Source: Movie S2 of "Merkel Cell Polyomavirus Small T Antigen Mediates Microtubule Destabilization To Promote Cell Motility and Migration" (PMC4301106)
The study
The authors express the small T antigen (ST) of Merkel cell polyomavirus, a virus linked to the skin cancer Merkel cell carcinoma, in cultured human cells. They test what it does to cellular proteins, the cytoskeleton and cell behaviour.

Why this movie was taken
It is one of a pair of live recordings of HEK293 cells transiently transfected with either EGFP alone (control) or EGFP fused to ST. From the file order this is probably the EGFP-ST movie, but no label in the frames confirms it. Cells were seeded sparsely in a 96-well plate, transfected, and 12 h later put in fresh medium and filmed on an Incucyte live imaging system. Single panel: transmitted-light image in grey with the green EGFP signal, marking transfected cells, overlaid. One image every 30 min for 24 h (49 frames). No clock or scale bar is visible.

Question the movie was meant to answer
How do the individual cells and cell groups behave over a day, and how does this compare with the other movie of the pair?

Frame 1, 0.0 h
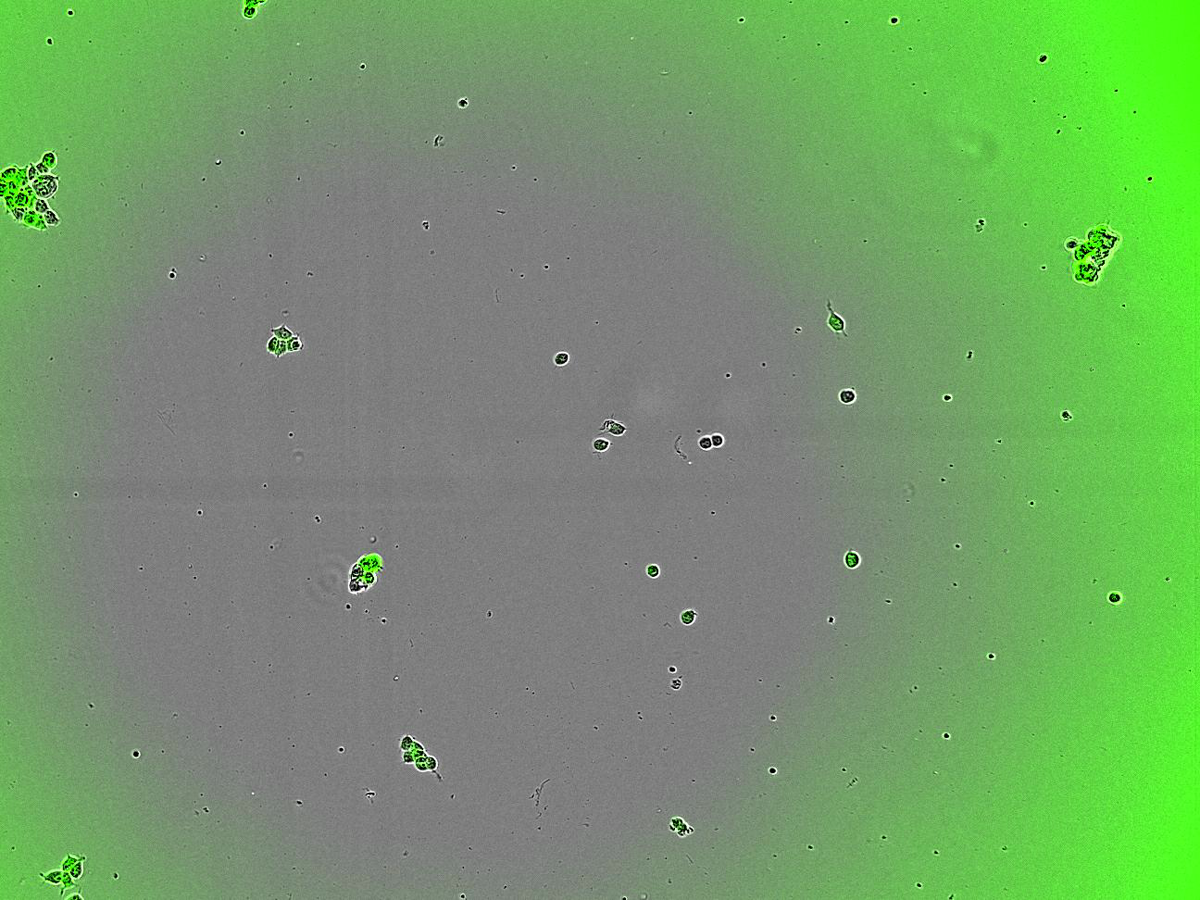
HEK293 cells, an adherent human embryonic kidney line, normally attach through integrins, push out actin-driven protrusions and hold neighbours together with cadherin junctions, so they tend to grow as compact islands. Whether a cell stays in its island or wanders depends on the balance between these contacts and the actin and microtubule cytoskeleton that shapes and polarises it. The viral small T antigen has no known enzyme activity of its own. In other work it binds cellular phosphatases, including PP4, and is linked to more unphosphorylated stathmin and less stable microtubules [PMC7019765]. The experiment asks whether cells expressing it, probably these, behave differently from cells with EGFP alone.

About 12 h after transfection, just after the medium change, the population is sparse: islands of a few to perhaps twenty cells, with singles and pairs between them, so there is ample free substrate. Many singles are round and poorly spread, which could mean weak attachment, mitosis or stress. One cell at the rim of the upper-left island is nearly twice as wide as its neighbours, probably polyploid or multinucleate. EGFP varies between cells, as expected of transient transfection: the brightest cluster mixes bright and dim cells, and the central pair shows none. The background glow toward the well edge makes expression unreadable there.

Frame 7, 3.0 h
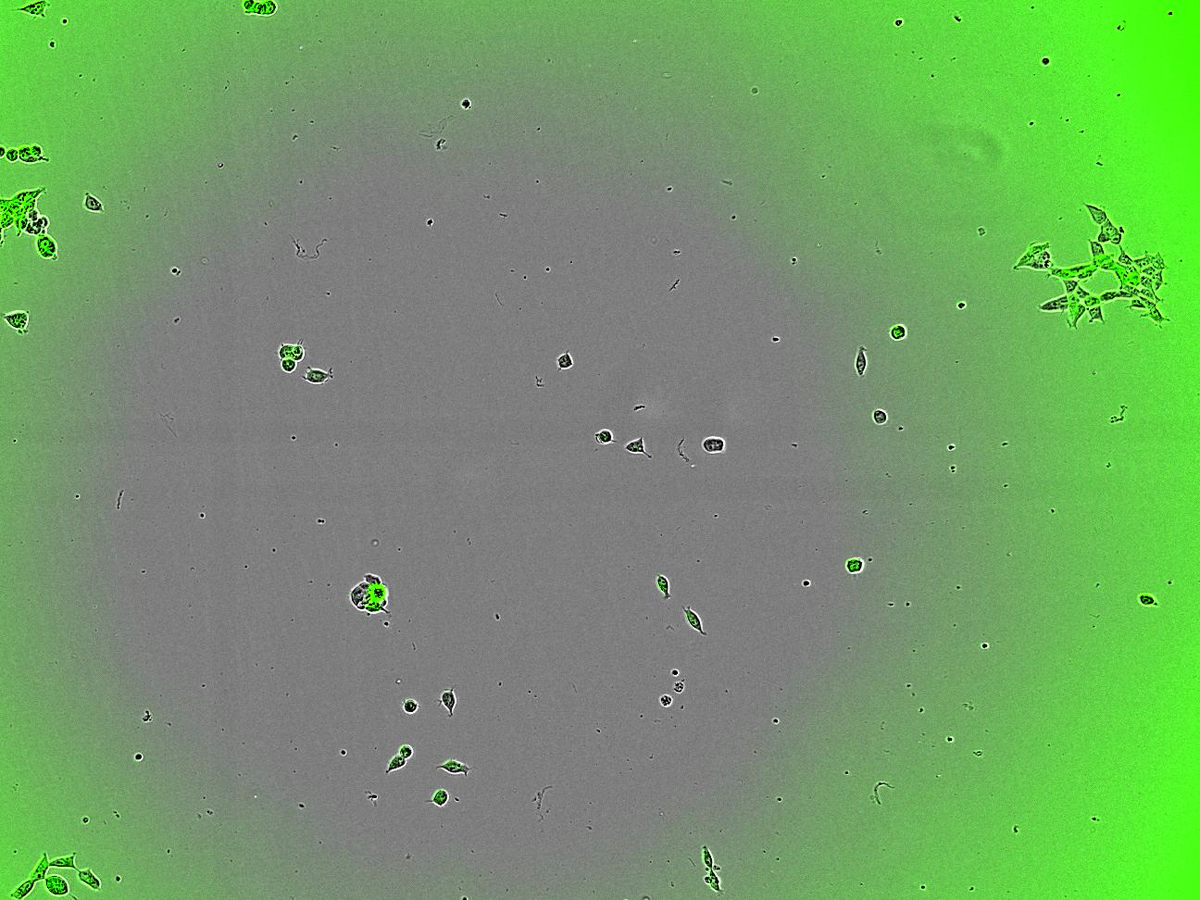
The islands are scattering: cells spread, pull on shared contacts and leave as individuals. Spreading comes first. Within 30 min compact groups put out pointed protrusions, and several round singles follow by 1.5 h, so many of those round cells were probably recovering from handling. Separation follows over 1-3 h. The upper-left island opens and releases cells, one pair staying joined by a thin strand before parting. The island of about six cells near the bottom becomes singles and a pair, and the four-cell island reshuffles before one cell leaves. The large island flattens, then opens gaps while staying connected.

One round single below that island is instead dividing: it is a doublet by 1.5 h, a linked spindle pair by 2.5 h and two separate cells by 3 h. It shows no EGFP above the glow, so leaving a partner does not require visible EGFP.

Protrusion and actomyosin pulling probably outweigh cadherin adhesion. Recovery from the medium change may start the spreading, but in the paired recording, probably EGFP alone, islands of similar size change shape over the same 3 h without opening. The cluster with the brightest EGFP stays compact here, so dispersal does not simply follow reporter level.

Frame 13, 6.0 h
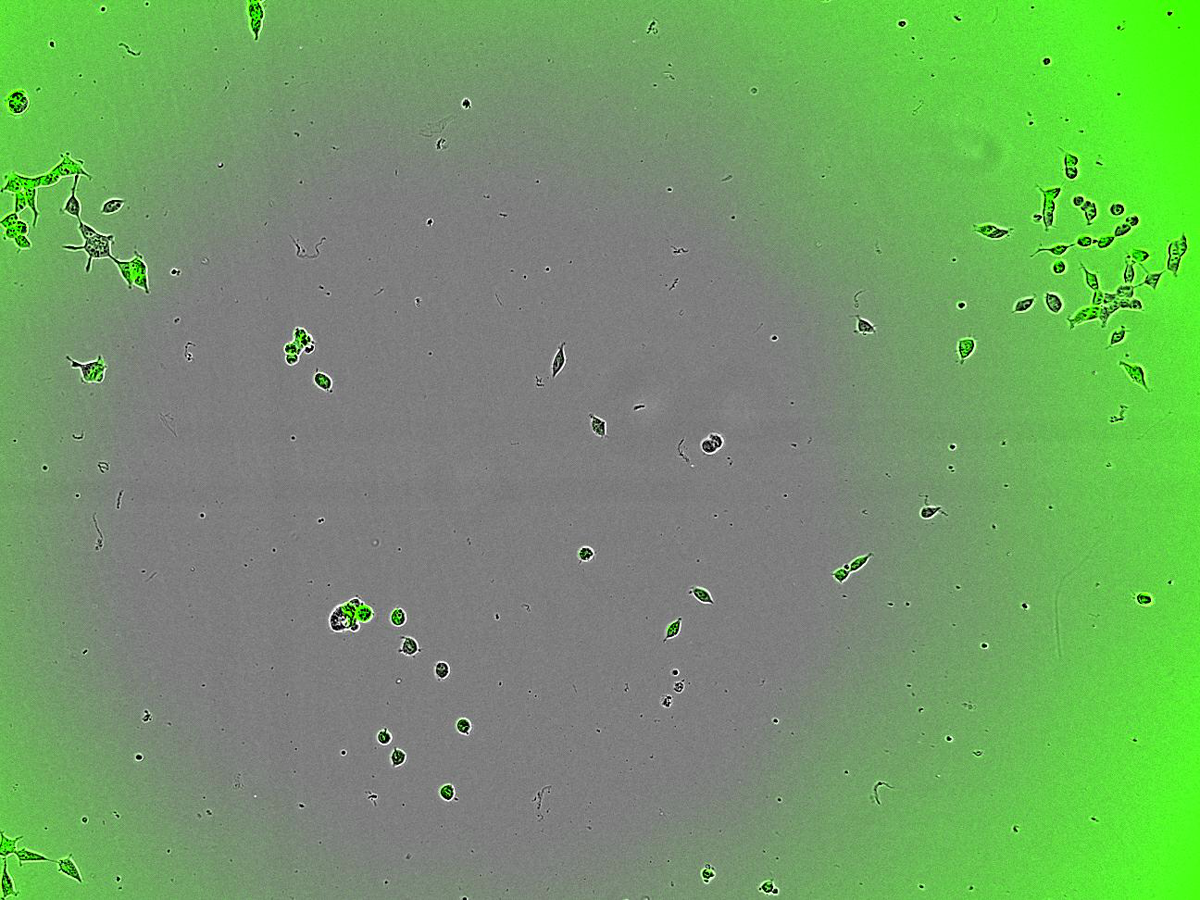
Scattering now overtakes the largest island, whose cells pull it apart from within. By about 4.5 h they have stretched into a ring of chains around an open space. Between 5 and 6 h those chains break into singles, pairs and a small remaining cluster. Several freed cells are round, perhaps because they retract once a taut contact gives way. The upper-left group is instead drawn into a network held by thin strands, with the giant cell as a star-shaped hub.

Released cells keep moving: some singles travel several cell lengths, switching between spindle and rounder shapes, which suggests cycles of protrusion and rear retraction. The share of cell area in thick, compact islands falls from about a third at 4 h to an eighth at 6 h, while in the paired recording it stays above half. Brief recovery from the medium change, common to both wells, therefore cannot by itself explain the dispersal. One EGFP-positive cell that stayed round becomes an elongated pair by 6 h, probably by division.

The brightest-EGFP cluster now releases an EGFP-positive cell, so its earlier compactness was not complete resistance to scattering.

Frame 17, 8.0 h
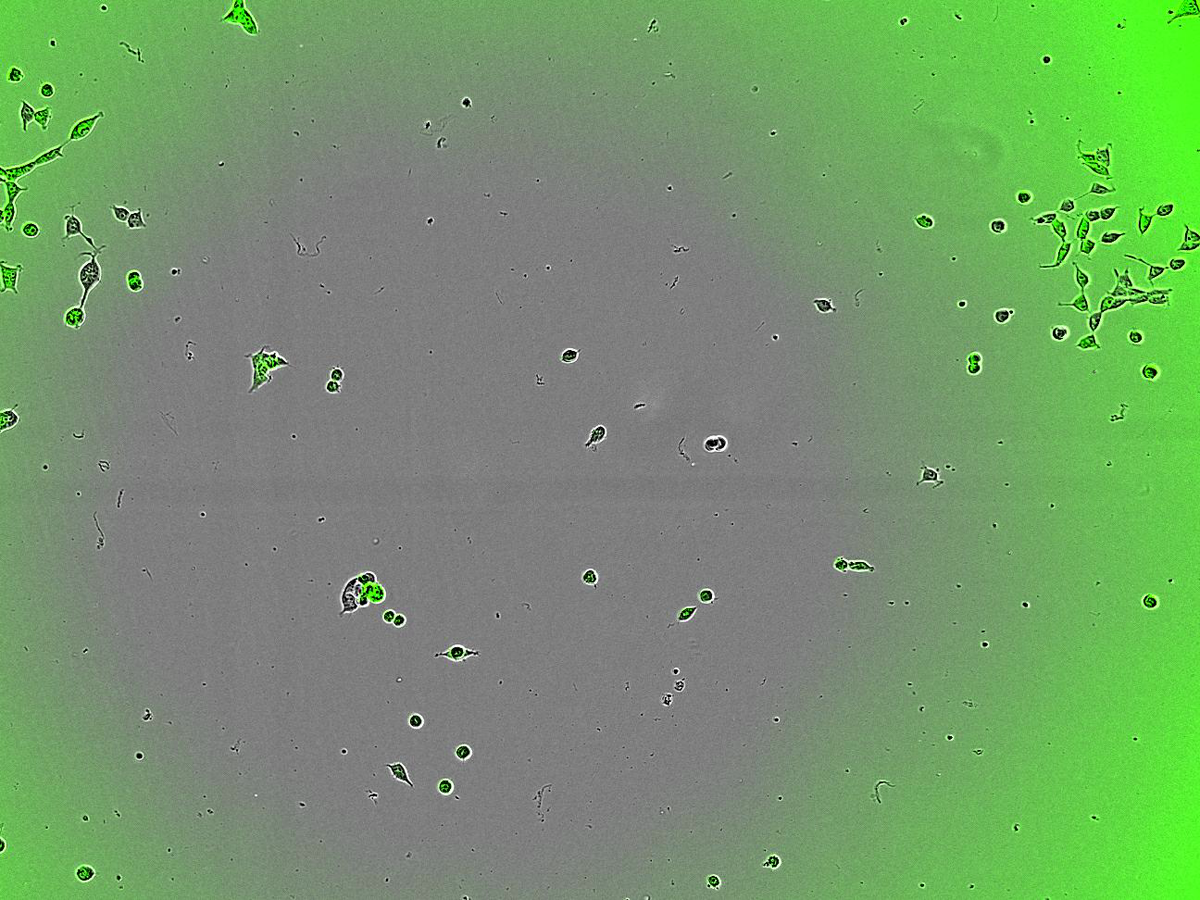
The cells are now in a state of loose, repeatedly renegotiated contact rather than simply falling apart. In the upper-left network, links have broken, leaving singles, pairs and the giant cell tethered to a rounded EGFP-positive neighbour by a thin process. The upper-right cells stretch into open chains, yet some rejoin others. Beside the brightest-EGFP cluster, two dim separate cells meet at 6.5 h and then move off together, a round one apparently riding on a spread one. Junctions can therefore form as well as fail, probably depending on whether protrusion and contraction outpace cadherin strengthening.

Single cells alternate between pointed and round within 30-60 min, consistent with cycles of adhesion and retraction. Rounding is not always retraction: the EGFP-positive cell released by the brightest cluster becomes two smaller daughters of similar brightness at 7.5 h, so these cells still proliferate. Another EGFP-positive cell near the upper-right group rounds up at 7 h and is a doublet at 7.5-8 h, a possible second division.

Scattering remains uneven. The small EGFP-positive cluster on the left spreads and extends points without separating, and the central round pair, which has no visible EGFP, stays together and barely moves.

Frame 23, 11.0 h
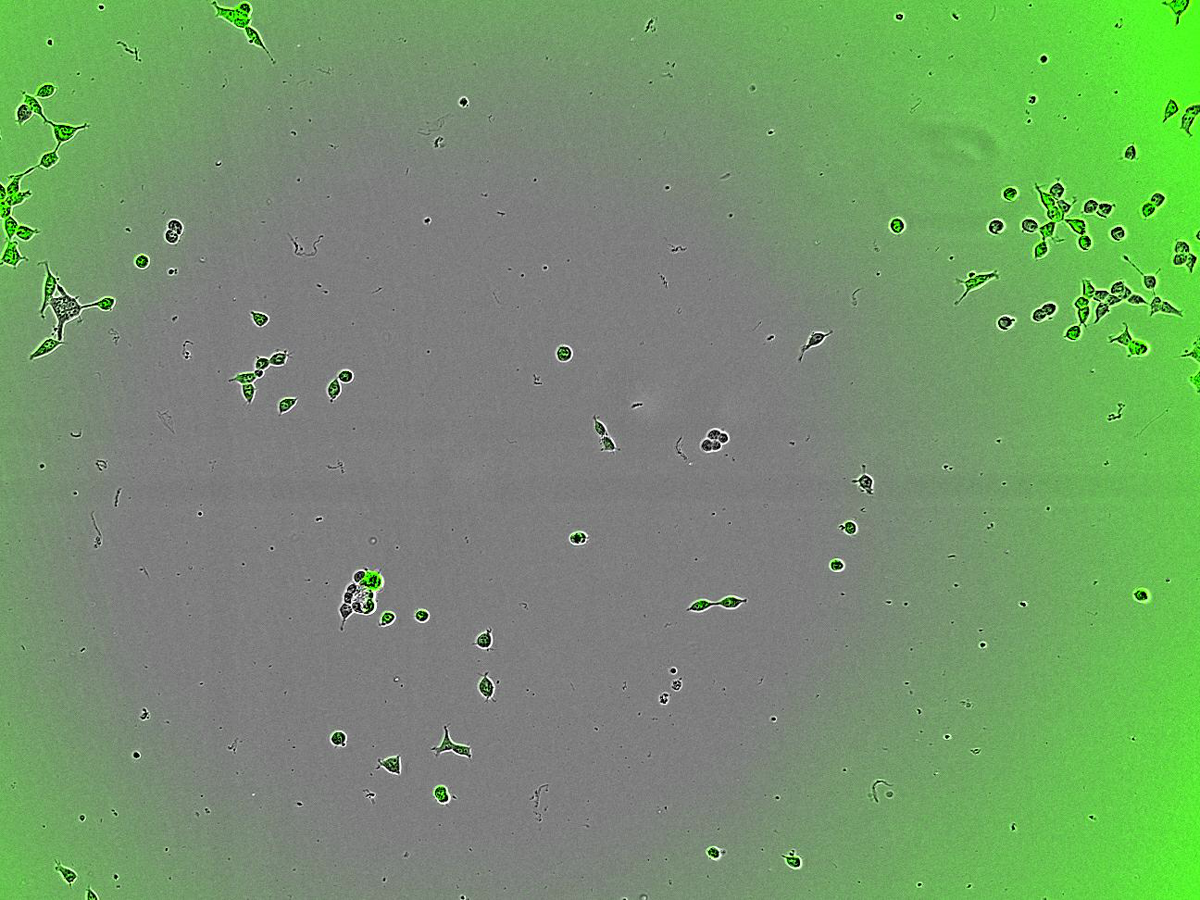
Proliferation and scattering now run side by side, but most new sisters stay joined rather than dispersing at once. Below the brightest-EGFP cluster, one round single becomes a doublet by 9 h and another by 9.5 h; near the centre, round singles become doublets by 10.5 h and 11 h. All are probable divisions, since cells in general round and loosen their adhesions in mitosis, and all four pairs are still in contact at 11 h. The daughters of the 7.5 h division are an exception and stand apart by 10 h. The two dim cells that had travelled stacked together separate again by 9.5 h, a contact of about 3 h.

The EGFP-positive doublet near the upper-right group spreads by 9 h into one outline and moves as a single body. Cytokinesis may have failed, or the sisters may be tightly apposed.

The small left cluster, cohesive at 8 h, flattens, opens from 9 h and becomes singles and a loose chain, so its cohesion only delayed scattering. The central pair, without visible EGFP, instead becomes four cells that stay together, perhaps because they spread little or express little transgene. Contacts still re-form elsewhere: two spindles meet end to end by 11 h.

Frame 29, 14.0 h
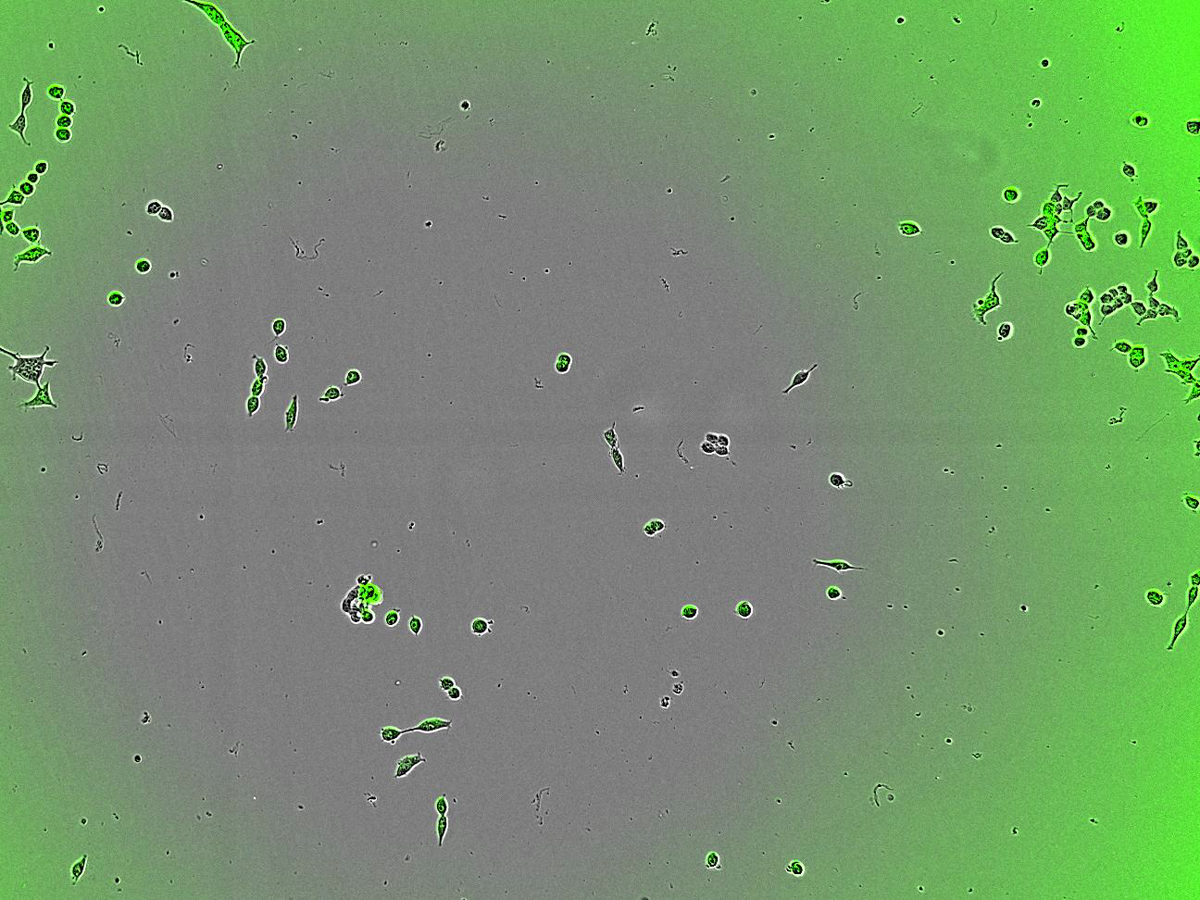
The cells now show two kinds of contact: chance meetings are brief, while sister cells often stay joined. An EGFP-positive spindle reaches the upper-right group, lies against it at 12-12.5 h and has pulled away by 13 h. The two spindles that met end to end stretch, part by 12 h and end as separate round cells. By contrast, the sisters of the 10.5 h division migrate several cell diameters together near the centre, and those of the 9 h division below the brightest-EGFP cluster alternate between a compact ball, a doublet and a linked spindle pair. A lasting midbody or surviving junctions could hold them.

Shape change does not always become travel: one single on the right extends a very long process by 13 h, then rounds by 14 h with little net movement, probably because its grip fails.

Below the brightest-EGFP cluster, two more cells round and are doublets by 12 h and 12.5 h, the second after showing a dark band like a metaphase plate. Its halves spread into one flat body by 14 h. The 9.5 h sisters had likewise become one body with two nucleus-like spots at 12 h, so some divisions may fail. Part of the upper-right chain re-compacts, so scattering is reversible. The central four extend short points at 12.5-13 h yet stay together.

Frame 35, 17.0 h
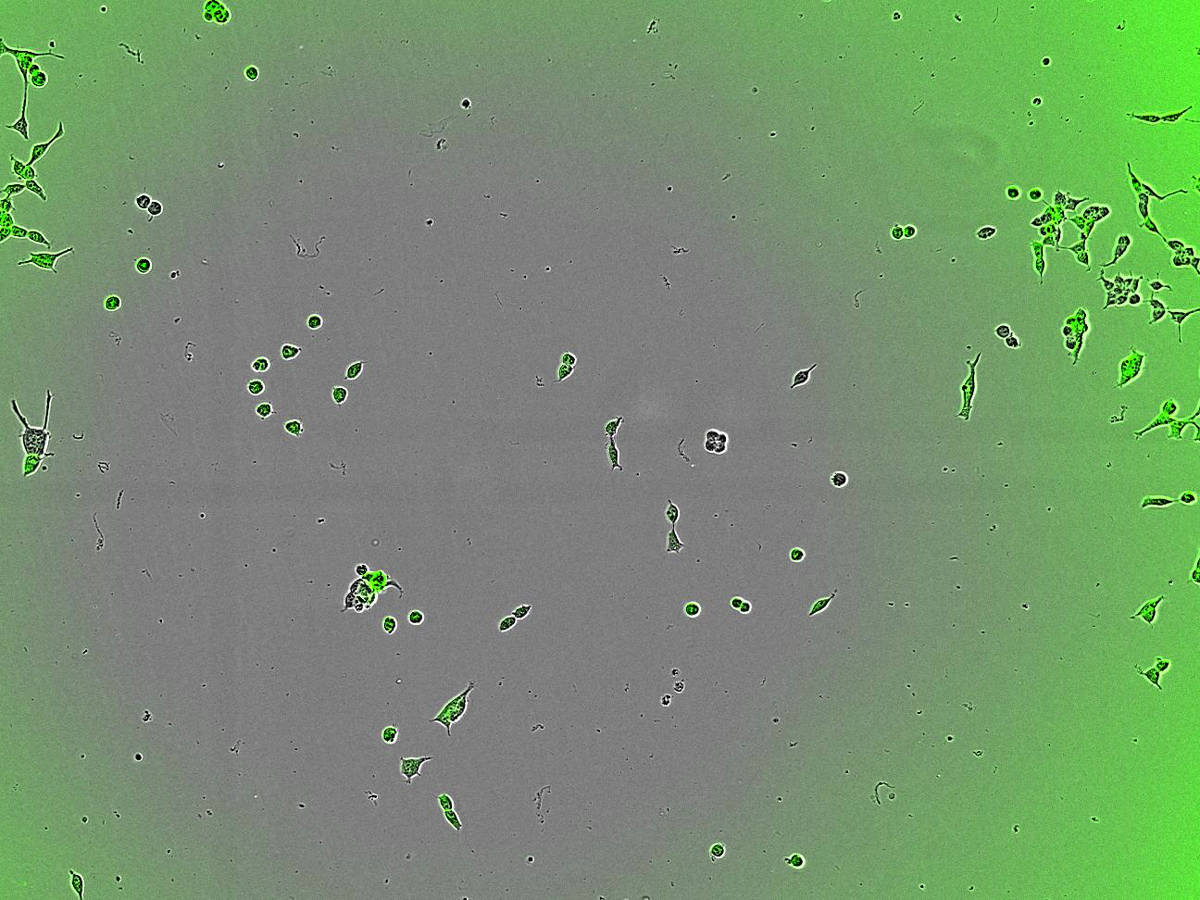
The cells stay in the cycle of contact and separation, but the outcome now differs between groups. The small left group spreads, makes brief contacts, then pulls in its protrusions from about 16 h and ends as mostly round, well-spaced singles. On the upper right, cells instead gather into denser clusters, so cohesion can still win where neighbours are close.

Partners also change. Below the brightest-EGFP cluster, a spindle leaves its linked neighbour at 14.5-15 h and joins the adjacent doublet. The central four remain together.

Division continues, with varied outcomes. One EGFP-positive cell beside the upper-right group is a doublet by 15 h and two separate cells by 16.5 h, whereas the sister pairs formed at 9-11 h near the centre and bottom are mostly still joined. Another EGFP-positive cell, spread at 14 h, rounds by 15.5 h and is a doublet by 17 h. Below the upper-right group, an EGFP-positive cell shows about three lobes at 14.5-15 h, which gather with a neighbour into one large body by 16.5 h. This could be a multipolar division that failed, or a tight cluster. A single on the right stays round for all three hours without doubling, longer than ordinary mitosis, so weak adhesion is likely.

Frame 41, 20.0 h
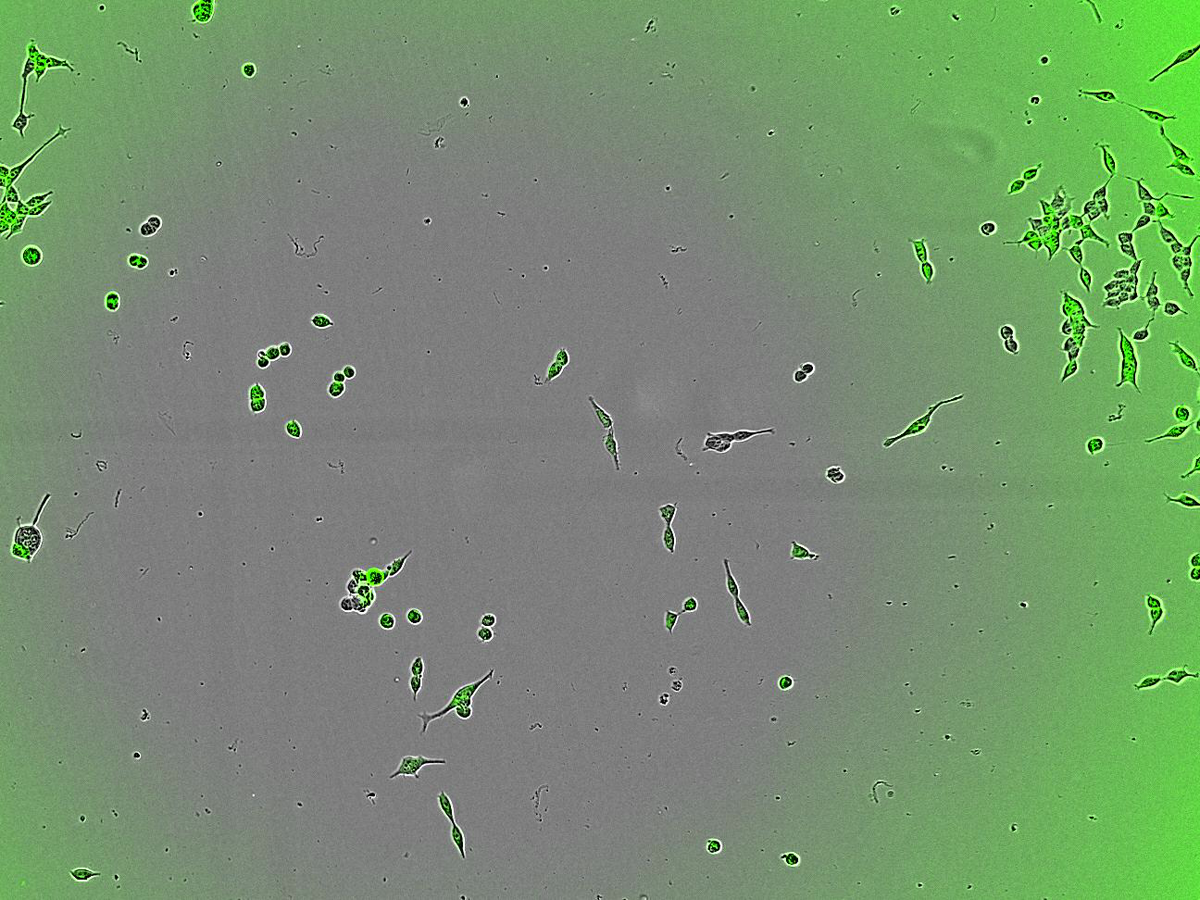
The cells keep dividing, dispersing and reassembling, while a giant cell migrates with a normal-sized partner. What travels down the left edge is this giant cell, with no visible EGFP, and one EGFP-positive cell attached at its front. They cover about seven ordinary cell diameters in 3 h, long processes trailing, and the giant cell rounds up by 20 h. An EGFP-positive spindle on the right also creeps forward, trailing a thin tail. Both suggest sustained front-rear polarity with slow rear release.

Scattering reverses in the small left group: its round singles extend points around 17.5-18 h, then gather into round clumps by 20 h. The central four loosen instead, and one member stretches outward while still attached.

Several singles become doublets, probably by division, including a migrating cell below the brightest-EGFP cluster by 18.5-19 h. Near the centre two round cells that had stayed apart divide at 17-17.5 h, and each sister pair spreads into linked spindles. The persistently round single on the right is lobed by 18 h and a doublet by 19 h, so a long, poorly spread period probably ended in division. The large EGFP-positive body formed from several lobes rounds for over an hour, then re-spreads as one: retraction or failed cytokinesis are both possible.

